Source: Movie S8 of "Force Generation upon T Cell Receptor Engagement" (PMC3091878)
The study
The authors bring a single human primary CD4+ T cell into contact with a model antigen presenting cell, an antibody-coated bead 2.8 µm in diameter, and follow the cell's mechanical behaviour. The bead is attached to a red blood cell that serves as a spring of tunable stiffness (a biomembrane force probe). Antibodies engage TCR-CD3 (anti-CD3), LFA-1 (anti-CD18), or both.

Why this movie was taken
It belongs to a set comparing the cytoskeleton with different bead coatings; here the bead carries both antibodies. The T cell expresses LifeAct-mCherry, which reports F-actin. Left panel: DIC, with the T cell held by the left micropipette and the red blood cell by the right one, the bead on its side facing the T cell. The operator can move the right pipette. Right panel: mCherry channel in a colour code (no colour scale given). Frames every 4 s, 120 frames; no clock is printed. Scale bar 5 µm.

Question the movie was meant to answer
What happens to the T cell's shape and to the distribution of its F-actin when it meets a bead that engages both TCR-CD3 and LFA-1?

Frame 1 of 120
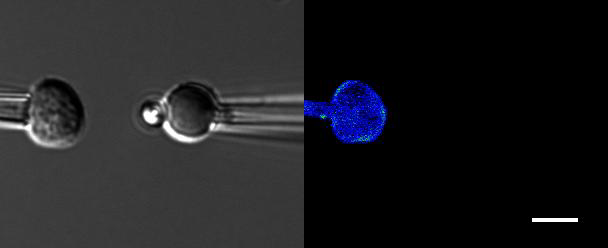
The T cell is at rest and has not yet met its target: about 6 µm of medium still separates it from the antibody-coated bead, so neither receptor is engaged by the bead. In the body, a CD4+ T cell reads antigen through TCR-CD3 and grips the presenting cell with the integrin LFA-1. In other work, TCR signalling drives Arp2/3-dependent actin assembly at the contact and activates LFA-1, whose cytoplasmic tail is linked to that actin, so signalling, adhesion and force generation are coupled. Here anti-CD3 and anti-CD18 stand in for the natural ligands, and the red blood cell behind the bead is a soft spring that yields if the T cell pushes or pulls. The test is whether the T cell reorganises its cortex and changes shape at one imposed site.

For now the T cell is compact and smooth, roughly 6 by 7 µm, with a short tongue aspirated into its pipette and no protrusion toward the bead. LifeAct reports a thin, patchy F-actin cortex over a diffuse interior signal, which probably includes probe not bound to filaments. Slightly richer patches lie at several places around the rim, one of them on the bead-facing side, so the cell shows no clear actin polarity toward the bead. This is the baseline.

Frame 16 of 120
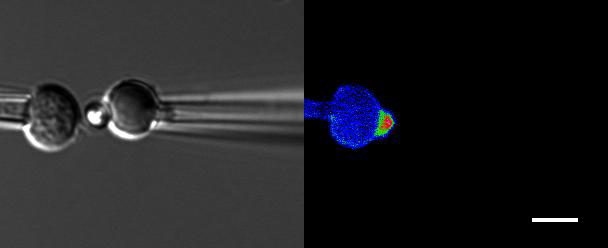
The T cell has recognised the bead and is now pushing an F-actin-rich protrusion out at the contact. The operator brings the bead against the cell by about 20 s, yet at 32 s the T cell still shows no protrusion; a LifeAct patch along one flank, already there before contact, has only strengthened. A dense F-actin nub appears by 40 s, and by 60 s it has widened into a cone reaching about 2 µm beyond the cell body, brightest near its tip. This lag suggests that receptor signalling, rather than touch alone, starts local assembly, probably through Arp2/3. The flank enrichment then fades, so existing cortex may also contribute.

The push is oblique. The bead rolls about 0.7 µm sideways on the red cell between 40 and 48 s, then partly returns. From 48 to 60 s it moves 0.3–0.4 µm away from the T cell and the near face of the red cell yields with it, while the pipette stays still. The cone is longer than this displacement and overlaps the near side of the bead, so much of the new actin probably grows alongside the bead rather than displacing it. There is no pulling yet. Which receptor drives which part cannot be told here.

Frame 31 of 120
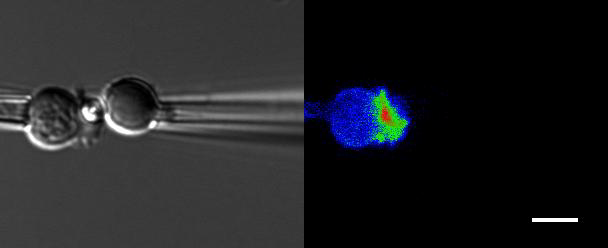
The T cell has gone from a compact push to spreading around the bead, and it is now pulling as well. LifeAct peaks in the protrusion at about 68–84 s. The F-actin then fans into a ragged sheet almost as wide as the cell, leaving a smaller, dimmer focus on the cell side of the bead. Summed over the contact, LifeAct climbs steeply to about 80–88 s and then stays nearly level, so the dimmer focus mostly reflects filaments spreading into thinner lamellae rather than net loss, although the brightest frames lie near the top of the display scale. In DIC, ruffled veils rise first along one flank of the bead and by about 100–112 s along the other, and one lobe reaches past its midline. This resembles a phagocytic cup, probably built by branched actin and held to the bead by LFA-1.

The push holds the bead about 0.35 µm out until roughly 80 s. The bead then reverses: it regains its original contact position by about 102 s and by 120 s lies about 0.25 µm closer to the cell, a total travel near 0.6 µm, while the red cell's bead-side face follows and its pipette stays still. The first half could be relaxation of the push; only the second half stretches the red cell beyond its starting state and so shows a pull. Retrograde actin flow or myosin II could supply it; the movie cannot separate them.

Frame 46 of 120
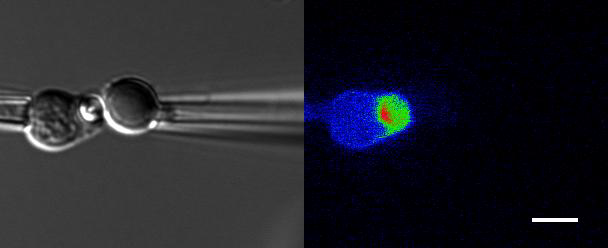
The T cell has resolved its ragged spreading into a close-fitting cup around the bead. The flank veils fold in or retract, mostly by about 140 s, with a last small ruffle gone by about 165 s. By 160 s LifeAct shows a rounded cap about 4.5 µm across, down from a fan of roughly 6 µm, and it changes little up to 180 s. The cap now covers almost the whole outline of the bead, while the densest F-actin stays at the base of the cup, on the cell side. Summed over the contact, LifeAct is about the same as in the fan, so the cell reshapes its actin rather than losing it. Lamellae that found no ligand probably withdrew, while membrane bound through CD3 and LFA-1 stayed, perhaps tightened by actomyosin.

The cell body now tapers smoothly into the cup. The pull finishes as the cup closes in: the bead creeps another 0.1–0.15 µm toward the cell by about 155 s, then stops roughly 0.4 µm inside its original contact position, so tension is held rather than growing. Closure at the red-cell side cannot be judged. Background grain rises while the cell body keeps the same level, so the display appears rescaled and only relative F-actin levels are safe.

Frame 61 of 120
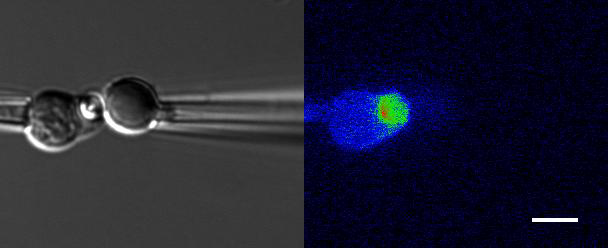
The T cell is holding its cup around the bead with little sign of further remodelling. Between 180 and 240 s, the dense LifeAct focus at the cup base looks smaller and weaker, but the whole cap fades with it: the focus stays about 1.4 times as bright as the middle of the cap, and the cap stays close to three times as bright as the cell body once the rising background is taken off. Measured against its own peak, the cap keeps its width of about 4.5 µm, so the apparent retreat along one flank is at most a slight thinning. The taper of that flank in DIC does not change either.

The cell body keeps a constant level only because the display appears rescaled to it, as the medium and the unlabelled red cell brighten meanwhile. Much of the dimming is therefore probably bleaching, and net filament disassembly is not shown. A cup whose F-actin pattern barely changes suggests assembly and turnover near balance, perhaps kept there by continued CD3 and LFA-1 engagement.

The bead and red cell stay where they were along the pulling axis, so the T cell shows no further pull and no release. Tension is probably sustained by the adhesions and remaining actomyosin, although the movie shows neither directly.

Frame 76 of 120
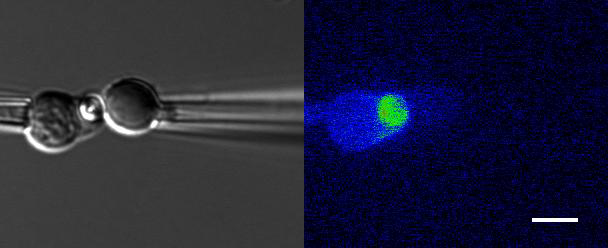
The T cell keeps its grip on the bead while F-actin evens out within the cup. Between 240 and 300 s, the LifeAct focus at the cup base falls from about 1.45 to 1.2 times the level in the middle of the cap, until it barely stands out. The rest of the pattern holds: the far rim and the tapered flank keep their share of the signal, the cap stays about 4.5 µm across when measured against its own peak, and it remains close to three times as bright as the cell body. F-actin is therefore still strongly polarised toward the bead.

Losing the focus while keeping the shell suggests that assembly at the base has slowed toward the rate elsewhere in the cup, as early receptor signalling wanes, or that filaments have spread along the cup wall. The overall dimming is better explained by bleaching seen through a rescaled display.

The cell outline, bead and red cell are essentially unchanged in DIC, so losing the dense focus costs the cell neither its cup nor its hold. Receptor bonds and the remaining actin network probably suffice.

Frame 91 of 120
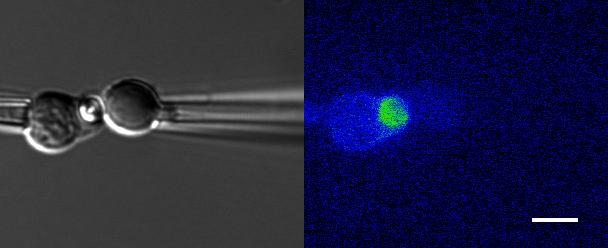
The T cell has settled into a steady hold: its cup stays closely fitted to the bead, and its F-actin pattern does not change between 300 and 360 s. The LifeAct focus at the cup base no longer stands out and does not rebuild. Cap, flank and far rim fade together on the display, and the cap stays close to three times as bright as the cell body once background is subtracted. The cap looks only slightly smaller, and its far rim keeps its share of the signal. The medium and the unlabelled red cell rise toward the level of the cell body, so rescaling of a bleaching signal probably explains the late fading, and further actin disassembly cannot be inferred.

F-actin remains strongly polarised to the contact, which suggests that turnover there is near balance, perhaps sustained by continued CD3 and LFA-1 engagement. The cell outline, bead and red cell do not move measurably along the pulling axis in DIC, so the cell neither pulls further nor lets go. A fairly even actin shell with bound receptors is apparently enough to keep the grip.

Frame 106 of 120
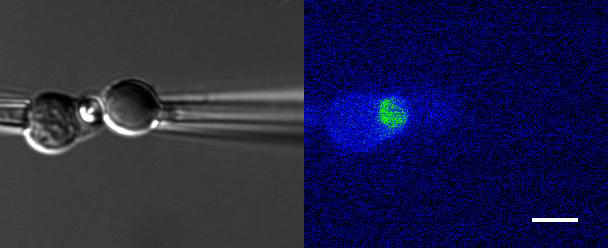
The T cell keeps holding the bead, with no visible change in mechanics or in the way its F-actin is distributed between 360 and 420 s. LifeAct in the cup looks dimmer and patchier, and its bright area shrinks from about 3.3 to 3 µm across. Relative to the cell body, though, the cap is as bright as before, and the far rim, the part farthest from the cell body, keeps the same share of the cap signal. The far rim has been the weakest part of the cup since it formed, probably because the actin sheet is thinnest there, so uniform fading drops it below a colour step first. The uneven crescent at 420 s is therefore not evidence that the cup is opening.

In DIC the cup outline, bead and red cell hold their places, so the T cell neither releases the bead nor pulls harder. F-actin stays polarised to the contact seven minutes into the recording, which suggests that turnover keeps replacing the shell, with bound CD3 and LFA-1 probably still anchoring it.

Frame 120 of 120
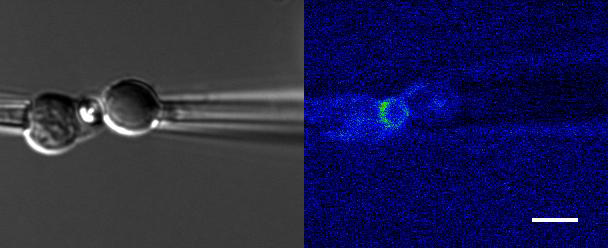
The T cell ends the recording still gripping the bead, with F-actin polarised to the contact and no sign of release. In DIC, the cup outline, bead and red cell hold their places from 420 to 476 s, so the cell neither lets go nor pulls measurably harder. LifeAct shows a compact cap with a bright area about 3 µm across from 424 to 472 s. It still stands about three times above the cell body after background is subtracted, and its far rim keeps the same share of the signal, so the shell of F-actin is being maintained rather than dismantled. The cap's outline is somewhat smaller than five minutes earlier, but its edges now lie close to the raised background, so true shrinkage is uncertain.

The abrupt ring and cell-side arc at 476 s should not be read as actin remodelling: the red cell and pipette, which carry no LifeAct, become outlined too, so stray light or changed imaging probably reshaped the picture.

Overall, the cell went through a delayed actin-driven push, spreading and pulling, then a lasting cup. Bound CD3 and LFA-1 with modest actin turnover probably maintain it, though their separate contributions remain unresolved here.

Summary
A CD4+ T cell reads antigen through TCR-CD3 and grips its partner through LFA-1. In other work, both couple to actin, which turns recognition into force (PMC6156151, PMC5778112). At 0 s this T cell was compact, with a thin, patchy, unpolarised F-actin cortex. The bead reached it by about 20 s. After a short lag, the cell built a dense F-actin nub (40 s) that grew into a cone about 2 µm long (60 s), rolling the bead sideways and pushing it 0.3–0.4 µm away. LifeAct peaked at about 68–84 s, then fanned out as ruffled lamellae spread around the bead, with little change in total contact signal. From about 84 s the bead reversed, passed its original contact position near 102 s and stopped about 0.4 µm inside it by about 155 s, stretching the red cell: the cell was pulling. The veils withdrew, mostly by 140 s, leaving a close-fitting cup by 160 s. The cup persisted without visible release to 476 s, and F-actin there stayed about three times the cell-body level, while its dense basal focus evened out by about 300 s. Bound receptors and actin turnover probably maintained it; most of the late dimming is probably bleaching on a rescaled display.

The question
The T cell loses its rounded shape, protrudes, spreads and wraps the bead in a lasting cup, while F-actin shifts from an unpolarised cortex to strong, lasting enrichment at the contact. The movie answers this clearly for shape and actin polarity: frame 1 shows the resting state, frames 11–16 the protrusion, frame 31 the spreading, and frames 41–119 the cup. It answers only partly for absolute late actin levels, because bleaching, display rescaling and the altered final image limit comparison, and for whether the cup closes at the red-cell side. One cell with both antibodies cannot show what CD3 and LFA-1 each contribute. The companion movies help: with anti-CD3 alone a cell sends out an F-actin-rich tube several micrometres long and builds no cup, and with anti-CD18 alone a cell shows neither a push nor F-actin enrichment at the bead in about five minutes. CD3 therefore seems to start the actin push, and adding LFA-1 seems to turn a tube into a cup, with one cell per condition.

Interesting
1. The cell switches from pushing (about 48–80 s) to pulling (past its starting point from about 102 s), as its F-actin fans out. Protrusive assembly may give way to retrograde flow or myosin II contraction. I am fairly sure of the sequence, but not of the mechanism. Test: track force with calibrated red-cell stiffness while inhibiting Arp2/3 or myosin II.

2. The cell spreads beyond the bead, then trims its veils to a tight cup (about 120–160 s), and the pull ends at about the same time. Lamellae may explore and survive only where receptors bind. The shape change is clear; ligand-dependent trimming is a guess. Test: vary bead size or pattern the antibodies while imaging membrane in 3D.

3. F-actin is densest at the cup base until about 240 s and then evens out without an obvious central gap, whereas many mature synapses lose F-actin at their centre (PMC7890359). Grip is unchanged, so adhesion may not need the dense focus. I am fairly sure of the hold and the evening out; the gap could be hidden without optical sections. Test: use a bleaching control and confocal imaging, then add latrunculin or block LFA-1 after cup formation.

